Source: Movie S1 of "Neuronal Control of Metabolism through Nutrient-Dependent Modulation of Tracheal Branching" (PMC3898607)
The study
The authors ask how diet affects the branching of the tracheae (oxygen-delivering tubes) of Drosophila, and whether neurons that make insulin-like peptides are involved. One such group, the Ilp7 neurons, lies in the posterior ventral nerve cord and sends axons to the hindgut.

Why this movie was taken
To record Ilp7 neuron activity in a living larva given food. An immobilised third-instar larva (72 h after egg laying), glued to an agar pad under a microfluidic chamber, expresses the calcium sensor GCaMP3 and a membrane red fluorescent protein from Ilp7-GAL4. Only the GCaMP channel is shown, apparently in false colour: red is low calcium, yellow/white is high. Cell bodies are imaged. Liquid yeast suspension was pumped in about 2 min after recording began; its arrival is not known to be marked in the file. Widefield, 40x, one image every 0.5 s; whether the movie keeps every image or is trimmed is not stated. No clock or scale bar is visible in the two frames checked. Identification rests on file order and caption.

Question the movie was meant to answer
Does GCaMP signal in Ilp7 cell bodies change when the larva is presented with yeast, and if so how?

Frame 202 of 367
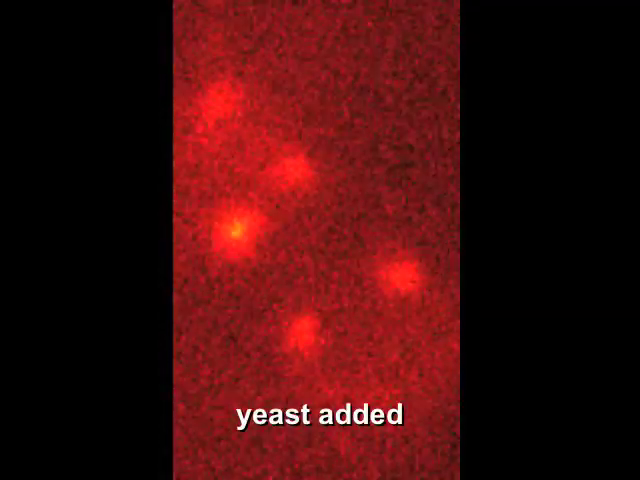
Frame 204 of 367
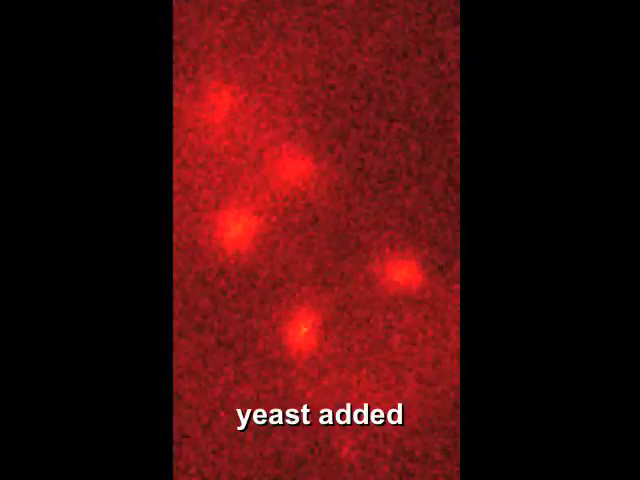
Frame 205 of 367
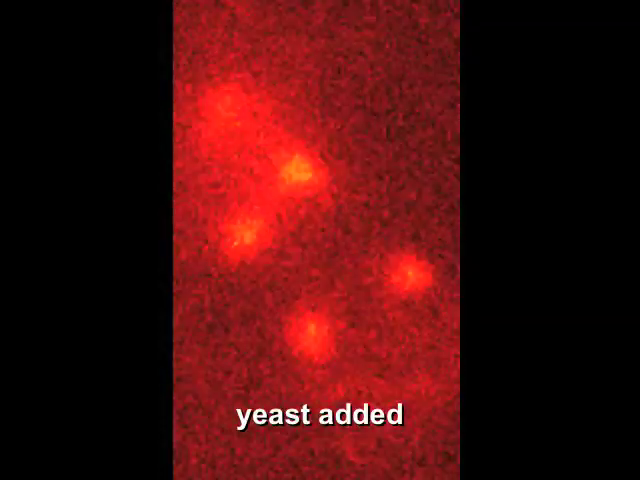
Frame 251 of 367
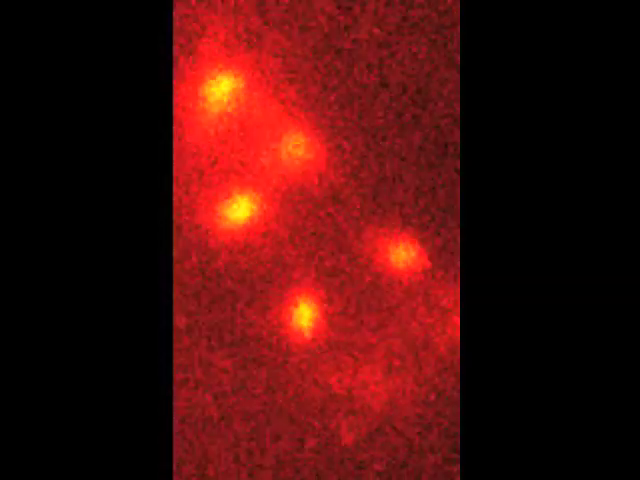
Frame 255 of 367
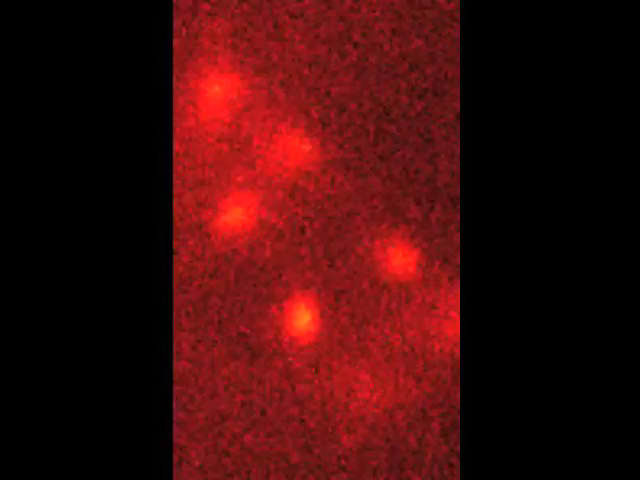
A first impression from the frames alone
Two Ilp7 groups with different dynamics: the trio cycles while the other cells hold calcium high. Seen: at 220 all three trio cells have collapsed to low or mid scale while both cells across remain near their highest. At 231 both groups are high. Lighting cannot do this, and one shared drive with identical cells would not. Inference: the groups differ in drive, intrinsic plateau properties or calcium clearance. A bursting group and a tonic group could have different peptide output, since sustained firing generally favours release of peptide vesicles.

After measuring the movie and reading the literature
Some food-sensing neurons oscillate, neighbours hold calcium higher
In one larva given yeast, five insulin-7 neurons rise and fall in step, but in two of them calcium falls only partway between peaks while in three it falls most of the way back; the paper already reports such a mix of spiking and more sustained cells.

Yeast makes the Ilp7 neurons of this larva produce calcium waves. The first reader saw, at frame 220, three cells dim while two across stay bright, and read a bursting group and a tonic group.

What cannot be tested comes first. The file has no red channel, voltage, evoked pulses or axon labels, so the cause and the cells' identities stay unknown.

The contrast itself is real. Between the peak near 213 and the trough near 220 the trio loses 70-79% of its yeast-evoked rise, the pair 22-30%. Over four troughs each trio cell falls further than each pair cell in 24 of 24 comparisons, under all 12 measurement settings. These are repeated measures of five cells in one larva. Clipping and repeated frames are excluded.

The description is overstated. Both pair cells dip in 4 of 4 troughs, in step with the trio, losing 41-63% in the first and fourth. The trio is mixed as well: t2 and t3 are active before yeast, t1 much less. The evidence supports a shared rhythm with graded depth, not two types.

Focus was a serious risk because the tissue moves with the rhythm. Cell spacing and sharpness stay steady. The bottom two traces of Figure S6A, which are red-normalised, appear to be p2 and a trio cell, probably t1, from this movie; at the second and third peaks they fall 42-45% and 79-91%. The match was read by eye. The same blue trace falls 72-74% in the first and fourth troughs, so p2 is sustained for about two cycles only.

Why the pair falls less is open. A slower filter of t2 or t3 fits the pair after yeast but predicts large pre-yeast waves that are absent; a filter of t1 does not fail so clearly. On reoxygenation in Movie S2 the lower two cells decay faster than the upper three, opposite to slow clearance in a pair, but cells cannot be matched. Drive or excitability is favoured, clearance remains possible, peptide release is untested.

The split did not repeat: in Movie S2, 26 of 48 comparisons go the same way, about chance, though under hypoxia.

The paper already says that most neurons spike more after yeast while a subset 'respond in a more tonic fashion', and shows two peptide classes of Ilp7 cell. Only the spatial grouping is additional, from one larva with unidentified cells. Low score: real, overstated, and already in the supplement.

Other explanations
1. Slower clearance or indicator kinetics in the pair (about 25% as main cause). For: decay looks 3-4 times slower in the pair; a leaky filter of t2 fits p2 after yeast (r2 0.90, tau 16.5 frames). Against: from t2 or t3 that filter predicts pre-yeast peaks of 189-225 units in the pair, observed 19-41; but from t1 it predicts only 58-65, with r2 0.81, so t1 as reference nearly rescues this rival. At return to 21% O2 in Movie S2, tau is 8-10 frames in the lower two and 11-20 in the upper three, the opposite order; cells are not matched between larvae.
2. Focus or tilt (about 5%). For: no red channel in the file; y shift correlates with all 5 cells (-0.49 to -0.79). Against: cell spacing stable (t3-p2 121-126 px over frames 212-236), sharpness flat, and the red-normalised traces keep the difference, if my match is right.
3. Out-of-focus haze around the trio: changes the values, not the order, in 12 of 12 settings.
4. Display saturation: no clipped pixels.
5. Pair and trio are the Pdf-negative and Pdf-positive Ilp7 cells: cannot tell. Fig 4B has 4 of each; the movie shows 5 cells with no orientation or marker.

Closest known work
Nearest: PMC3898607 (source, opened by keyword): same cells, same stimulus, the spiking-versus-more-tonic difference stated and, by my match, plotted from this larva. Left as new: only that the 2 less-modulated cells lie apart from the other 3 in one larva.
PMC4244571 (opened, passages): PDF and HGN1 hindgut neurons of the larva show calcium rhythms of about 38 s and fire sequentially; same region, different populations, spontaneous.
PMC3038267 (opened, passages): about half of adult Ilp7 neurons innervate the hindgut; anatomical subsets, no calcium dynamics.
PMC5818553 (opened, opening passages): excitability and clearance both shape GCaMP signals at fly motor terminals; same ambiguity, different cells.

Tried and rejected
Gaussian soma fits (width reached its bound). Decay constants with a pre-yeast baseline (clipping made p1 look fast at 276-288; redone). Shared drive through a slower filter: fits after yeast, over-predicts before yeast from t2/t3, much less from t1. Movie S2 as a partial replicate: minimum/maximum ratios overlap and trough comparisons give 26 of 48; its top cell flattens near 500 and may be clipped.

